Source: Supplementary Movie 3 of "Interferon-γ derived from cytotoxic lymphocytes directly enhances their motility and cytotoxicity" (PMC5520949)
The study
The authors film mouse cytotoxic CD8 T lymphocytes (CTL) in skin grafts and in culture with primary keratinocytes (KC), and test what interferon-gamma does to their movement and killing.

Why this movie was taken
It is an example of the two-cell culture assay. EGFP+ CTL (green, about 7 µm) are cultured with primary mouse KC (uncoloured, less distinct, about 20 µm) loaded with the ovalbumin peptide SIINFEKL. FLIVO-red in the medium becomes brighter red in cells with activated caspases, so some background red is expected. Left panel, 'CD8 cells': merged brightfield, red and green. Right panel, 'T cell tracks': green channel with software tracks of the CTL; the cyan-to-magenta bar has no values and probably codes speed (not stated for this movie). Whole tracks may be drawn from the first frame. The methods give one image every 12 min; the printed clock runs from 0:00:00 to about 30:40 h. Scale bars 50 µm. No interferon or antibody treatment is stated for this movie.

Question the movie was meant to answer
How do CTL move and behave among peptide-loaded KC, and does caspase activation appear in either cell type, when and where?

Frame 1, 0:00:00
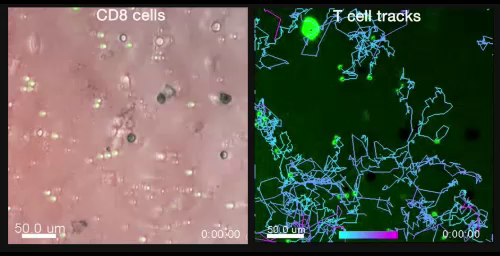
This culture pairs a killer with its target. The EGFP+ cytotoxic T cells (CTL) crawl by actin-driven amoeboid migration, while the keratinocytes (KC) should display SIINFEKL on MHC class I. If the CTL recognise it, as OVA-specific cells would, known biology predicts that they slow, form a synapse and deliver perforin and granzymes or engage Fas, activating caspases in the target. FLIVO would report that, and also caspase activation in the CTL themselves, so the assay probes search, contact and death together.

At time zero, the CTL are small, compact, EGFP-bright cells, scattered singly or in groups of two to four. The KC are hard to outline. Several dark bodies, about 15 µm across, lack EGFP and leave shadows in the green channel; they may be rounded or dead KC, or debris. The FLIVO signal is a diffuse haze with no distinct bright cell, so caspase activation is not evident at the start.

The tracks probably preview the whole recording: some are tight tangles, suggesting local searching or retention, and others are longer excursions. They do not show that the CTL have moved yet, or what they touched. One EGFP-channel body of about 25 µm is too large for a single CTL and may be a clump or autofluorescent material.

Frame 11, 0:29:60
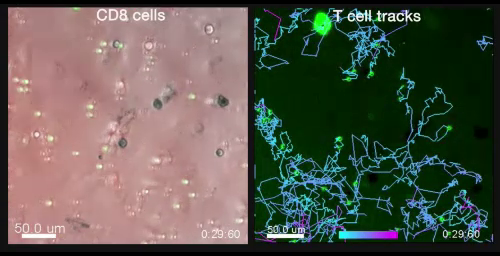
The CTL are now actively searching, each at its own pace. Because the whole field drifts, and differently in the two panels, I judge movement only against neighbouring bodies. A lone CTL shifts by roughly 15 µm relative to the nearest dark body in 30 min, about 0.5 µm/min net. The short row of CTL beside the central pale clump breaks up, so these cells had not settled into stable contact. By contrast, the group of about four stays together within one of the tight track tangles, consistent with local retention by adhesion, antigen or neighbouring CTL.

One CTL closes on a small, round EGFP-negative body within the first ten minutes and remains against it, perhaps sampling peptide-MHC. Whether this body is a live KC, or the contact a synapse, cannot be told. No discrete FLIVO-bright cell appears, so no caspase activation is evident in either cell type, including at this contact. The large EGFP body mostly follows the field drift, giving no clear sign of crawling.

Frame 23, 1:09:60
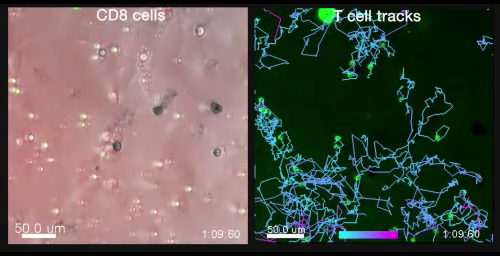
The CTL divide into wanderers and residents. The lone CTL followed earlier moves about 22 µm relative to its nearest dark body in 40 min, still near 0.5 µm/min net. It turns and covers most of that distance before about 0:50, then slows, a stop-and-go pattern typical of amoeboid searching.

Three CTL around the small round EGFP-negative body barely shift against their surroundings. Instead, this body moves about 10 µm away from the CTL it had touched and toward a second one. I therefore correct the reading of stable sampling: that contact did not last, and the earlier closing may partly have been the body's own movement. It is probably loosely attached, perhaps nudged by CTL or carried by the medium, and shows no firm synapse.

The cluster in the tight tangle also stays together, so local retention persists, with antigen, adhesion or crowding all possible causes. FLIVO remains diffuse, with no evident caspase activation in CTL or KC.

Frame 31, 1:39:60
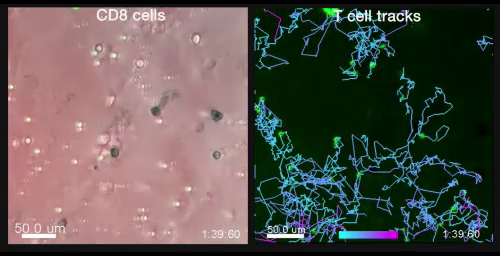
The searching CTL speeds up and takes a straighter course. The lone CTL travels about 22–25 µm relative to its surroundings in 30 min (roughly 0.8 µm/min net), in similar steps, ending about 15 µm centre to centre from the dark body with a granular trail. This persistence suggests sustained polarity, but chance or guidance could explain the approach, and contact is not clear.

Two of the three resident CTL near the small EGFP-negative body stay nearly fixed, while the third shifts about 10 µm in the last 10 min. The body slides about 15 µm past them, mostly by 1:30, supporting loose attachment rather than a stable synapse. Another bright, rounded EGFP-negative cell, probably a detached KC, becomes oval after 1:20 with no CTL beside it. It may be deforming or tumbling, so this is not evidence of killing.

Two CTL turn paler and pinker in the merge, yet EGFP remains in the track view. Channel misalignment could explain this, so caspase activation is not established.

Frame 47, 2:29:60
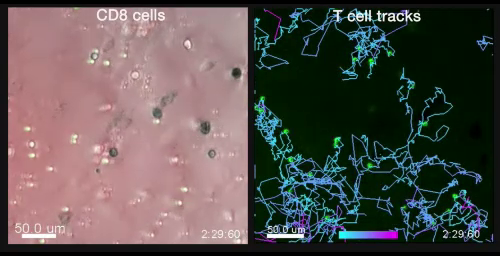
The searching CTL has now stopped. The lone CTL closes the last few micrometres onto the dark body with the granular trail and, from about 2:00, stays against its edge, about 11 µm centre to centre. This half-hour pause is the most persistent single-cell contact so far; it could be antigen-driven arrest, or simple adhesion to debris or a dead cell. Another CTL, farther down the field, moves about 17 µm relative to that body, so motility is not lost generally.

The small round EGFP-negative body again has CTL beside it, and a CTL from nearby has joined the group. Stable synapses remain unproven.

No FLIVO-bright KC appears beside the docked CTL. The docked CTL has lost its pink tint and the other pinkish CTL still crawls, so my earlier suspicion of caspase activation in them weakens. The oval rounded cell alternates between rounder and longer outlines, favouring tumbling. Another dark body slides about 25 µm without a CTL beside it, probably loosely attached.

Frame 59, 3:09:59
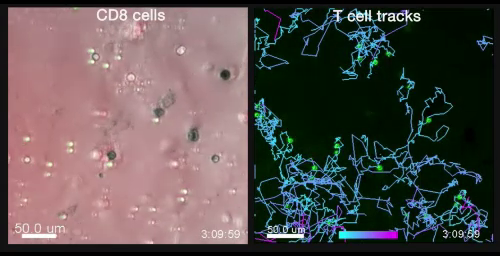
The CTL show arrest and release side by side, while caspase activation begins away from them. The lone CTL remains docked on the dark body with the granular trail, now for about 70 min, and the two keep about the same spacing. This is stronger evidence of retention, though the dark body's lack of visible response fits a dead cell or debris as well as a live target. A second CTL creeps about 9 µm around the other dark body by the pale clump and stays close to it.

Meanwhile, a CTL beside a bright-rimmed, EGFP-negative round body at the left apparently lets go and shifts about 25 µm, mostly between about 2:50 and 3:00. The body shows no obvious change, so that contact looks like sampling or chance adhesion rather than a completed kill. Neighbouring CTL may blur this cell's identity.

Two CTL still flank the small round body, and another moves about 10 µm closer.

A KC-sized granular clump near the upper edge, pale when it came into view, turns FLIVO-positive between about 2:40 and 3:10. The nearest visible EGFP+ CTL is about 50 µm away, so this death is probably spontaneous or was set off before the clump entered the field. The partners of the docked CTL stay FLIVO-dim; non-recognition, an already dead target or slow killing would each explain this.

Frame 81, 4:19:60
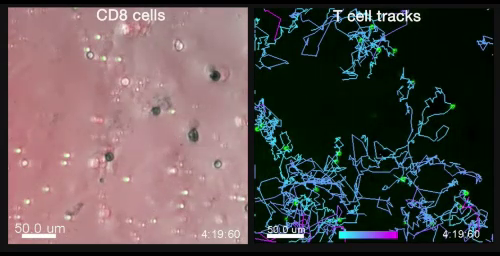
Both docked CTL have now released and gone back to migrating, so these contacts were long but reversible. The CTL on the dark body with the granular trail slides around its edge by about 3:50 after some 100 min of contact. It then crawls off, ending about 24 µm centre to centre from the body and beside the trail, which now looks looser and more scattered. The CTL at the other dark body leaves after 3:30, faster: it is over 40 µm away by 4:00 (above 1 µm/min), then pauses. I therefore revise my reading of firm retention.

Detachment could follow a completed hit, loss of signalling, or simple adhesion running out. Neither dark body changes clearly or becomes FLIVO-bright, so a kill is not supported; debris or already-dead cells remain likely.

The group around the small round body loosens, with one CTL moving off, yet its members stay within the same tangle, retained in a neighbourhood rather than on one target.

Caspase labelling instead grows where no CTL is seen. The KC-sized clump near the upper edge wavers, then brightens with FLIVO over about 22 µm by 4:20, with every visible CTL at least 50 µm away. A small, flattened, EGFP-negative body also becomes weakly FLIVO-positive from about 3:10 to 3:20. Its signal spans only about 10 µm, so it could be a dying CTL that had already lost EGFP or a KC fragment. No EGFP+ CTL turns FLIVO-positive.

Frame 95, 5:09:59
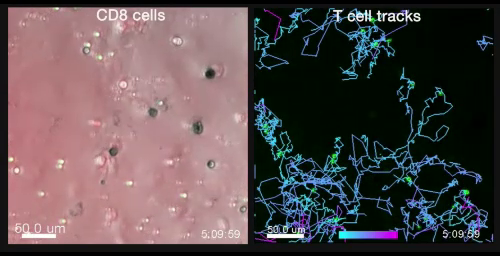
The freed CTL has not left its old contact site: it turns back and probes the debris instead. Relative to the dark body, it holds still until about 4:30, closes to about 15 µm centre to centre by 4:40, then moves about 11 µm into the granular trail by 4:50 and lingers there to 5:10. I therefore correct my last note: its departure was a short excursion. Adhesive material, residual peptide-MHC or chance turning could each explain this; since the trail looks like cell remnants, it is weak evidence of recognition. The EGFP dims in the trail, then brightens again, so partial masking or defocus is likelier than CTL death.

One CTL stays against the small round body for most of the interval, and its neighbours shift only slightly, so local retention continues. The body shows no visible damage. The oval dark body slides roughly 18 µm with no CTL beside it, again suggesting loose attachment.

No new FLIVO-bright CTL or KC is evident.

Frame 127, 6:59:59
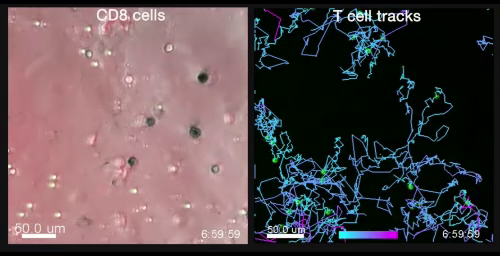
The searching CTL has settled again, this time on the remains rather than on the dark body. It moves about 11 µm away from that body by 5:30, then stays 25–29 µm from it, centre to centre, for about 90 min at the edge of the grey granular material. Adhesive remnants or residual peptide-MHC could hold it there; a live target is not evident.

The CTL around the small round body keep sampling: two line up beside it around 6:20, then the group spreads out, and the body looks unchanged. To the lower left, two CTL remain paired while swivelling around each other, probably through CTL–CTL adhesion or as recent daughter cells.

Another dark body and the pinkish material beside it advance together about 25–30 µm, steadily, near 0.3 µm/min. That suggests transport by a crawling KC, so my "loosely attached" explanation may not fit every sliding body. The carried material becomes slightly more FLIVO-positive toward 7:00, which fits dying remains gaining caspase label, though compaction could concentrate it too. The KC-sized clump at the upper edge stays FLIVO-positive, while the small flattened body loses its weak signal, perhaps by turning or leaving focus. CTL keep EGFP without evident FLIVO.

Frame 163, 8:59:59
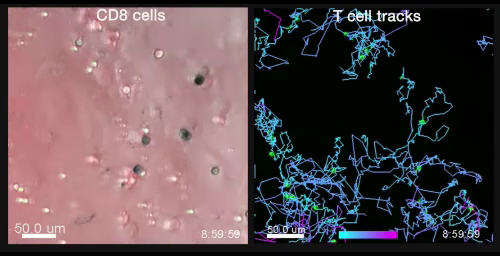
The remnants lose their hold on the searching CTL, which returns to the dark body. It lingers by the grey remains until about 7:40, then creeps roughly 30 µm in 80 min (near 0.4 µm/min) and ends about 15 µm from the body, centre to centre, at or near contact. Meanwhile the body and its granular trail advance about 24 µm relative to a neighbouring dark body, away from those remains, at a slow, steady pace. A crawling KC may carry them, which weakens my reading of inert debris; following by the CTL could be attraction or chance.

A second CTL passes the dark body with pinkish material, reaches about 30 µm beyond it, then turns back within 20 min to touch it.

At the lower left, the swivelling pair no longer stays together, while three or four CTL gather nearby, so CTL–CTL association is reversible. The small round body moves away from two of its CTL, again without visible damage. No newly FLIVO-bright CTL or KC is clear; existing pinkish material persists.

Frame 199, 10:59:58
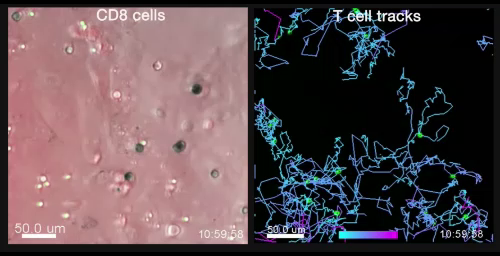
The two contacts now have opposite outcomes: one CTL stays attached while the other resumes searching. The first remains within about 9–17 µm, centre to centre, of the dark body with the granular trail for the full two hours. It ends at its closest approach, after shifting partway around the edge. Because the pair drifts together, tethering or following is likelier than chance passing, though antigen recognition is unproven.

The second CTL stays about 10–12 µm from the dark body with pinkish material until about 10:00. It then travels over 50 µm away at roughly 1 µm/min, ending near another pinkish body. Such fast repolarisation argues against CTL exhaustion or injury. The body it left looks unchanged, so this again resembles sampling.

At the lower left, two or three CTL gather around a bright, EGFP-negative round body from about 10:20. At the upper left, other CTL reach the KC-sized FLIVO-positive clump, with up to three at its edges from about 10:20. The clump was FLIVO-positive hours before they arrived, so these contacts cannot have started its caspase activation; residual peptide-MHC, adhesive remains or chance may draw them.

No CTL or KC becomes newly FLIVO-bright, so the prolonged contacts have not produced detectable caspase activation here.

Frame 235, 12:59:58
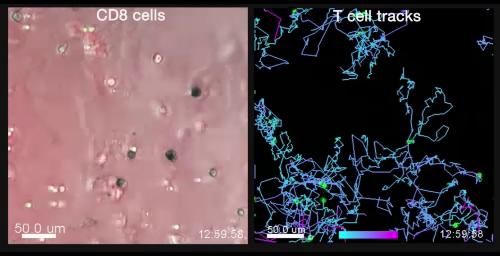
The docked CTL is now held far longer than at any earlier contact. It stays about 8–10 µm, centre to centre, from the dark body, moving only slightly around its edge, so attachment now totals about four hours. The body neither fragments nor becomes FLIVO-bright, which favours adhesion or unproductive retention over a quick kill.

Three CTL meanwhile stay on the FLIVO-positive clump at the upper left for the whole interval, two side by side on its top and one at its lower edge. They keep EGFP and show no FLIVO of their own. Because the clump was already dying when they arrived, this looks like retention on dead or dying cells, through leftover peptide-MHC or simple adhesion, rather than a new kill.

The CTL near the other pinkish body leaves it, covering about 30 µm in the first 20 min, then stays nearly still from about 11:40 with no distinct body beside it; a flat, indistinct KC could be holding it. At the lower left, several CTL bunch tightly around 12:40, consistent with transient CTL–CTL adhesion.

Three dark bodies drift together, while a bright round cell and its granular halo move steadily the opposite way, probably carried by migrating KC. The small pale oval looks ragged at 13:00 with no CTL attached and without FLIVO above background.

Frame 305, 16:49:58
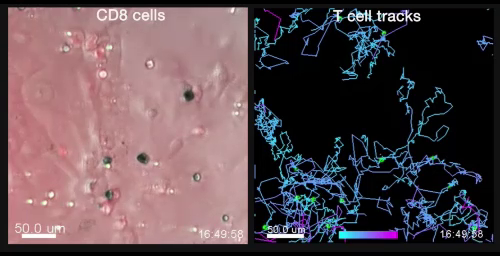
The docked CTL is still motile but remains tethered. It stays against its dark body for the whole interval, bringing attachment to nearly eight hours, and shifts gradually from the upper right to beneath it, either by crawling or because the body turns. The body neither breaks up nor becomes FLIVO-bright, again favouring nonproductive adhesion.

The paused second CTL resumes movement. It ends about 21 µm from the central dark body, mostly closing in between 14:50 and 15:30, but contact is unclear. The CTL on the upper-left FLIVO-positive clump disperse from about 13:20, leaving one that stays at its edge until about 16:40, so even contact with dying cells is reversible.

At the left, a very large, thin outline with a nucleus-like ring becomes distinct, probably a spread KC or part of a KC sheet. It stays intact with no clear CTL docking, and spreading cells like this could be what moves the dark bodies.

The ragged oval travels about 50 µm leftward, becomes FLIVO-positive from about 13:30 and brightens steadily to 16:50. Its signal spans only about 10–12 µm, nearer to a CTL than to a KC, and it carried no EGFP earlier and has no CTL attached. It is probably a small apoptotic cell or fragment; a dead CTL that had lost EGFP fits, but its origin cannot be traced.

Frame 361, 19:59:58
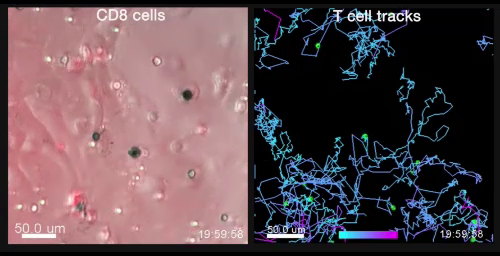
A stretched keratinocyte or KC sheet lets go, and the brightest FLIVO signal so far follows within minutes. Until 19:00, a bright, raised KC region with a long taut process sits beside the lower-left dark body. By 19:10 it has collapsed around that body and the weakly FLIVO-positive clump next to it; by 19:20 a KC-sized mass there is clearly FLIVO-positive, and its signal rises further to 19:40. The dark bodies above and below spring apart, from about 75 to 100 µm, consistent with recoil after release of actomyosin tension; this supports KC carrying them.

Detachment followed by caspase activation in that KC would explain the sequence, but compaction of the labelled clump could contribute. An EGFP+ CTL crawls in from about 18:00, touches the clump by 18:50, is still there at the collapse and leaves by 19:20. This is a brief contact with the clump, not visibly with the raised KC, so CTL killing is possible but unproven.

The docked CTL rides upward with its dark body after nearly eleven hours, but the recoil loosens the pair: their centres, about 7 µm apart before it, are 11–14 µm apart by 20:00. The dark body remains FLIVO-dim. The second CTL edges around the central dark body, remaining about 20–25 µm away.

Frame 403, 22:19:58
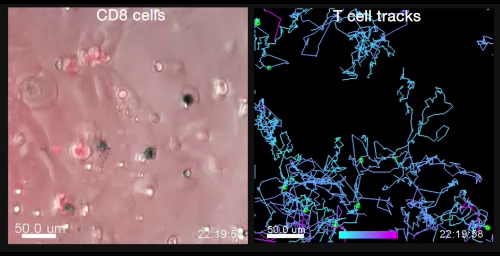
A KC beside the long-docked CTL collapses and then becomes FLIVO-positive, the clearest death sequence so far. Until 21:20, the KC edge is a long taut strand reaching the dark body. By 21:30 it buckles, and the body with its granules jumps about 15 µm away, consistent with lost adhesion and released actomyosin tension. By 21:40 a rounded, bright-rimmed cell lies within a swollen, balloon-like outline; it is still FLIVO-dim at 21:50 and strongly positive at 22:00. Caspase activation thus becomes detectable 20–30 min after the shape change begins.

The long-docked CTL had already sat 12–16 µm from the dark body's centre, slightly off it and beside the strand. It stays at the collapsing cell's lower edge from 21:40 to 22:00 and ends about 25 µm from its centre. I therefore revise "nonproductive adhesion": its partner may have been this barely visible KC. A second EGFP+ CTL climbs the strand, rests beside the first at 21:20, and has left by 21:30. Some twelve hours of contact fits slow CTL killing of peptide-loaded KC, for which prolonged attachment was required in the same assay (PMC4011687). Spontaneous death remains possible, since no synapse is resolved.

The large ringed KC stays intact and FLIVO-dim.

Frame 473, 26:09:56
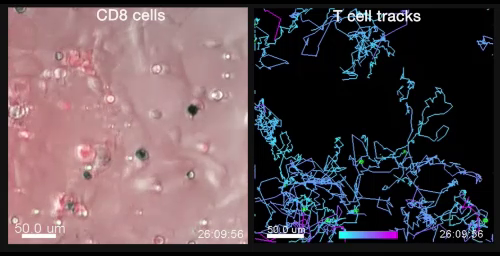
Keratinocyte (KC) loss now spreads to the left. A long KC process below the large ringed KC is still stretched at 24:20 and gone at 24:30, when a cluster of bright blebs appears at its upper end, consistent with one KC retracting and blebbing. The ringed KC above outlasts this: it keeps its outline until about 25:10, then shrinks between 25:20 and 26:00, and only a faint FLIVO signal is beginning by 26:10. A further KC beside the FLIVO-positive upper-left clump rounds up at 25:10 and blebs by 25:20. Actomyosin-driven blebbing of apoptotic KC is the probable reading; no CTL attack is resolved at any of these.

A small pale body lower on the left, roughly CTL-sized, turns weakly FLIVO-positive at about 25:00–25:20. It had no visible EGFP shortly before, so it may be a dead CTL or a fragment.

The KC that collapsed earlier stays round and FLIVO-positive for nearly four hours without obvious fragmentation. The nearby CTL lingers about 22–37 µm from its centre. The dark body slides around to this CTL, leaving its granules behind; these gather into a FLIVO-dim, KC-sized mass, perhaps another KC rounding up with engulfed debris.

Elsewhere, one upper-left CTL makes a quick excursion and returns, so CTL motility persists.

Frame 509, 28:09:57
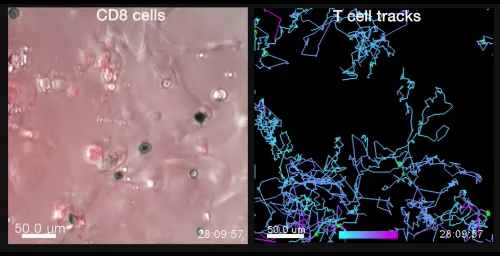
Keratinocyte (KC) breakdown continues at the upper left. The shrunken ringed KC becomes faintly but clearly FLIVO-positive by 26:20, after its change of shape. Between 27:00 and 27:10 the larger FLIVO-positive clump and the pale bodies beside it spring apart, roughly from 40 to 80 µm, as folds brighten in the sheet above. The small round EGFP-negative body, which had sat against the clump, is thrown about 60 µm to the left edge, where a cluster of bright blebs appears at the same moment. This fits a KC that spanned the gap losing its anchorage and rounding into those blebs, with recoil on both sides. Balloon-like blebs then swell on the clump by 27:30, and the left-edge blebs become granular within 20 min, consistent with apoptotic fragmentation. CTL visit this area, but the panels align too poorly to show contact.

The CTL beside the earlier collapsed KC regains its old partner: it works around the dark body while both shift about 34 µm, near 0.3 µm/min, past the FLIVO-positive KC. The second CTL leaves the central dark body and joins it, their spacing falling from about 60 to 15 µm. A shared cue or chance could explain this. The granular mass stays FLIVO-dim, and both CTL keep EGFP without evident caspase activation.

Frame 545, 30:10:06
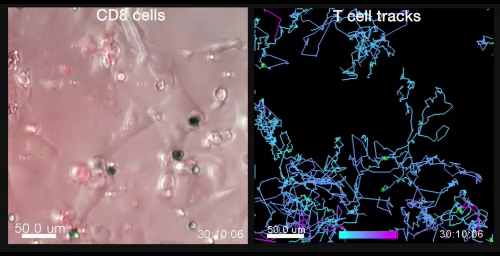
Another keratinocyte (KC) connection gives way, and the field recoils on both sides. At 30:00 the FLIVO-positive KC, its dark body and the central dark body still keep their places, but the pale KC folds on the right are already breaking into blebs. By 30:10 the left dark body has moved about 31 µm left and the central body about 34 µm right, widening the gap between them from about 42 to 100 µm. The upper dark body barely shifts, so this is probably release of actomyosin tension, with a KC failing first on the right. Bright, balloon-like bodies now lie there and beside the central dark body, suggesting collapsing KC. A lower neighbour had been rounding since about 28:30. None has strong new FLIVO signal; earlier, shape change also preceded it.

One CTL stays attached and is carried with the left dark body. The second had already left by about 28:20, their spacing growing from about 15 to 50 µm, so that gathering was transient. Neither visibly docks on the collapsing cells beforehand, so spontaneous detachment remains possible.

At the upper left, the small FLIVO-positive body, about 10 µm across and labelled for many hours, moves past the pale dying cells and away from them. It is a persisting dead cell or fragment, not a new product of their breakdown.

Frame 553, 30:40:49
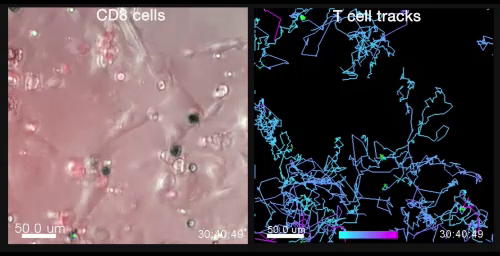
The keratinocytes (KC) that collapsed half an hour ago are now breaking up. On the right, the smooth, balloon-like bodies turn granular by 30:21 and fragment further to the end. The body beside the central dark body swells clear by 30:30, then turns granular. At the upper left, a bright-rimmed body gives way to granular lumps only in the last ten minutes. These newly collapsed KC stay FLIVO-dim, although the earlier collapsed KC and the small upper-left body still signal strongly in the same frames; the FLIVO-positive body beside the right-hand fragments was there before. The change therefore fits apoptotic fragmentation with labelling still to come, as in the earlier KC, but secondary lysis or caspase-independent death fits as well. Only the older bleb clusters at the left edge are faintly FLIVO-positive.

The dark bodies shift only slightly, so most of the recoil is over; the spindle-shaped KC lying between them lengthens along its axis, perhaps taking up load or respreading.

One CTL stays on the left dark body and a second remains about 40 µm away. At the upper left, an EGFP-bright CTL appears well away from its earlier positions, so CTL are probably still motile. No EGFP+ CTL becomes FLIVO-positive. Death here is late and mainly in KC, with CTL causation unresolved.

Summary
EGFP+ CTL search by amoeboid crawling, and peptide-loaded KC should stop them through SIINFEKL–MHC I recognition. During the first 11 h, CTL alternated between runs of about 0.5–1 µm/min and reversible pauses; one contact lasted about 100 min before release near 3:50. Some CTL stayed local, met in transient groups, or sat for hours on an already FLIVO-positive clump (about 10:20–16:40). From about 9:00, one CTL held a dark body for some ten hours and its neighbourhood for over twelve, although its real partner was probably a barely visible KC.

A KC-sized clump turned FLIVO-positive early, at about 3:00, with no visible CTL within 50 µm. Most KC death came late. A raised KC collapsed by 19:10 and a mass there was FLIVO-positive by 19:20. Near the long-docked CTL, a taut KC edge buckled by 21:30, rounded and swelled by 21:40, and was FLIVO-positive by 22:00. Blebbing and loss of KC outlines followed at the left from 24:30, with further collapse and granular breakdown from 27:10 to 30:40. Neighbouring bodies recoiled as KC connections failed, while other KC remained spread. A few EGFP+ CTL were still visible, and probably motile, at the end.

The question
Partly answered. CTL behaviour is clear: they mix searching, sampling and prolonged but reversible retention (0:30–4:20, 9:00–21:30). FLIVO appears mainly in KC-sized cells: one clump from about 3:00, then 19:20, 22:00 and 26:20 onward. The KC that collapsed last (30:00–30:40) were still FLIVO-dim. Two small bodies of about 10 µm also became positive (one weakly from about 3:10 and again from 13:30, another from 25:00). They are CTL-sized, and the movie's legend says small apoptotic T cells are present, but neither can be traced to an EGFP+ CTL here.

Cause is unresolved. The collapse at 21:30–22:00 is the best candidate for CTL killing: in the same assay KC attached to CTL died on average at about 21 h, and long attachments needed cognate peptide (PMC4011687). A second CTL also touched the KC edge at 21:20. At 19:10 a CTL was in brief contact with the clump. Still, no synapse or lethal hit is visible, other KC died without clear CTL docking, and KC alone show 5–7% death in that assay. Without peptide-free or CTL-free controls here, spontaneous KC death remains possible. Static tracks show paths, not targets.

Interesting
1. KC collapse accompanies abrupt separation of neighbouring bodies (19:10, 27:10, 30:10), each within one 10-min image step. Dying KC may redistribute tension and move CTL partners. Recoil is fairly clear, its actomyosin origin only probable. Laser cutting, blebbistatin and traction-force microscopy could test this.

2. KC shape change precedes visible FLIVO by roughly 10–60 min in three cells (19:10 before 19:20, 21:30 before 22:00, 25:20 before 26:20). Another movie of this assay is described as colour change first, then blebbing (PMC4011687). Early detachment or membrane damage could come before caspase activation, or FLIVO could bind slowly. A FRET caspase-3 reporter, a membrane-impermeant dye and a caspase inhibitor, imaged every minute, would separate these.

3. Visible EGFP+ CTL fall from about 20 to about 5 in the track panel, while the remaining cells stay similarly bright even as the background darkens. Simple bleaching is therefore an unlikely full explanation; CTL may have left the field, moved beneath KC or out of focus, or died, since dying CTL lose EGFP in this assay (PMC4011687). Confidence in the decline is moderate, in its cause low. A stable nuclear label, three-dimensional imaging and a viability dye would test it.

